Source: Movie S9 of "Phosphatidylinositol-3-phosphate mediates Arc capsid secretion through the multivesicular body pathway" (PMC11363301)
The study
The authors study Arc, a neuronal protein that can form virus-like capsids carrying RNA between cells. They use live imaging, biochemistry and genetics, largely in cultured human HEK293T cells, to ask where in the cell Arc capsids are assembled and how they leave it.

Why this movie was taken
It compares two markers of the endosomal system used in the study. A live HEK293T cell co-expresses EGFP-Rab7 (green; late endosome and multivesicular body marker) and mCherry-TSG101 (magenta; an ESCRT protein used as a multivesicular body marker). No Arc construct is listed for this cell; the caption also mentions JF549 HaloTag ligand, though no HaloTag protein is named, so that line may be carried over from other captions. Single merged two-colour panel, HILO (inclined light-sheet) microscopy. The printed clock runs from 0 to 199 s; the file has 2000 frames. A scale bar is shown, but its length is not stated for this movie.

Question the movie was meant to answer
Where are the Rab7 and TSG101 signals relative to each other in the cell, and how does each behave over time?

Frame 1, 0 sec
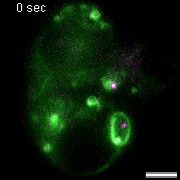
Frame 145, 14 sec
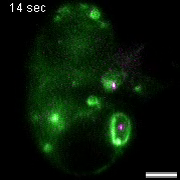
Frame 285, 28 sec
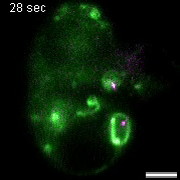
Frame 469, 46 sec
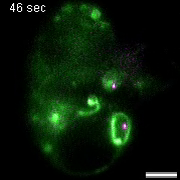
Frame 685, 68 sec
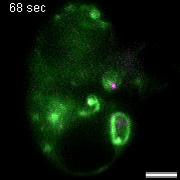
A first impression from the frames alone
A TSG101 particle moves within an endosome outline, repeatedly blurs and recovers, then is lost. Frames: a compact TSG101 spot lies away from the rim in the section and takes small steps. It blurs near 17 s and is compact by 28 s. It becomes a broad haze at about 62-80 s, recovers at 85-91 s, and looks partly compact and slightly lobed near 108 s. It spreads again at 114-131 s and is undetectable by about 136 s, while the Rab7 rim stays sharp. The early 17 s blur, not covered in the notes, shows that blurring and recovery can take only seconds, which fits depth excursions better than repeated disassembly. Established: ESCRT-I acts on the cytosolic face, so TSG101 loose in the lumen would be unexpected. Inference: TSG101 may have been trapped in an intraluminal vesicle or aggregate. The final loss could be a longer excursion, dispersal, degradation or rupture of the carrier. A patch on membrane above or below the focal plane remains possible.

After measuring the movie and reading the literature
TSG101 spot drifts inside an endosome's outline
In one cell, a bright spot of TSG101, a protein that normally works on the outer (cytosolic) face of endosomes, wanders slowly within the outline of a large endosome, blurs and sharpens once as if it moved up or down, and is lost from view after about two minutes; whether it is truly inside could not be tested.

First, what could not be tested: there is no z-stack, so whether the TSG101 spot is in the endosome's lumen or on its upper or lower face cannot be settled. This is one spot in one endosome of one cell, with overexpressed mCherry-TSG101. Five other movies, only one with TSG101, could hardly test it.

What is seen is clear. TSG101, a part of ESCRT-I, normally acts on the cytosolic face of endosomes. Here a spot far above background sits typically 1.2 um from the Rab7 ridge in the section. It wanders: squared displacement is 0.125 um2 in 6.4 s, against 0.001 um2 for a TSG101 spot on a neighbouring compartment. It blurs mildly at 17-20 s, strongly at 61-81 s and recovers, then widens again and reaches background by 134 s.

The one strong blur is best read as motion out of focus. As it begins, the spot widens while its summed signal stays the same (5,302 against 5,283); the rim and the neighbour stay sharp. This does not hold for the whole movie. The sum is low at the very start with a narrow spot, dips at 70-79 s and declines after 92 s. Gain or loss of TSG101, bleaching or black clipping may contribute there.

Evidence for the lumen is two main runs, at 8-14 s and 88-90 s, when the spot is sharp near the middle while the rim is sharp. For a round endosome that puts it about a micron from membrane. Against it: a flattened endosome would still look like a ring; the spot tends to be brighter nearer the rim, as a surface patch would be, although not significantly; and it moves far more slowly than a free small vesicle in water. The Rab7 signal also dims and its visible area shrinks, so the plane or organelle changed slowly. I put the lumen at 0.55. The final loss may be degradation, dispersal or further defocus; clipping prevents a choice.

The paper already plots this endosome: Fig. S6D shows the spot inside the ring, fading and returning, without comment, under a cartoon with TSG101 on the rim. Its text counts colocalization. Uptake of TSG101 into intraluminal vesicles was already suggested (PMC6062606), and ESCRT-dependent engulfment of STING bodies has been filmed (PMC10014584). New here is only one resolved trajectory and its unplotted loss.

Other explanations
1. TSG101 patch or attached vesicle on the top or bottom face, or in cytosol above or below the endosome: about 0.3. For: slow motion; amplitude-radius rho +0.34/+0.50 (not significant); no z data; flat organelle not excluded. Against: central sharp runs while the rim is sharp; sigma shows no relation to radius (rho -0.05), a weak test because only a small region was visited.
2. Cytosol-facing invagination, cup or tethered ingrowth: about 0.15. For: confinement to the upper-middle region, slow motion, a nearby hook-shaped Rab7 structure. Against: no neck visible; not excluded.
3. Repeated disassembly and reassembly: about 0.05 for the 61-81 s event (integral kept at first, same compact spot returns). For the changes at 0-7 s and after 92 s, gain or loss of TSG101 is NOT excluded.
4. Stage drift or bleaching: <0.05 for the 61-81 s event. For the slow changes not excluded: the Rab7 blob at the endosome's foot falls from 209 to 126, left rim from 235 to 168, and the area above threshold from 622 to 480 px, so the endosome or its plane in view did change slowly, though rim width did not. Neighbour saturation can hide bleaching.
5. Compression or green bleed-through: rejected for the spot, not for its fine shape.

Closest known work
Nearest opened: PMC6062606 (passages). Live TSG101 on single EGF endosomes; prolonged TSG101-EGF co-occurrence 'may reflect its internalization into ILVs', citing Malerod 2011 (Traffic; not opened, title from the reference list). Same: TSG101 in the lumen is already proposed. Differs: endosomes tracked as puncta; no spot resolved inside a rim in the passages read.
PMC10014584 (passages read): compact STING vesicle chunks engulfed into the Lamp1 lumen, live and by CLEM, needing Tsg101 and Vps4. Differs: STING, not TSG101, is the imaged cargo.
PMC6195633 (search abstract only): machinery usually escapes encapsulation. PMC4253088 (search abstract only): large ESCRT-dependent ILVs.
Established knowledge: TSG101 is a common exosome marker.
Left as new: one trajectory of a TSG101 spot within a resolved Rab7 outline, including the loss. Ten searches found no such track, but most hits were read only as abstracts.

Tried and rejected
Duplicate frames: none. Stage shift for the 61-81 s blur: rejected by steady rim and neighbour widths. Bleaching for that blur: rejected, it recovers. Radius tests of a surface patch: sigma no relation, amplitude rho +0.34 in the surface direction but not significant; indecisive. Shell model for focal plane: cannot exclude a flattened endosome. Injection test: true loss and extreme defocus inseparable, since sigma 7-9 px with a modest black floor is undetectable. Conserved integral as a rule for the whole movie: fails. Second example in the top Rab7 ring: only 1-2 units mean excess, fading. Fits after about 132 s jump to the rim and were discarded.

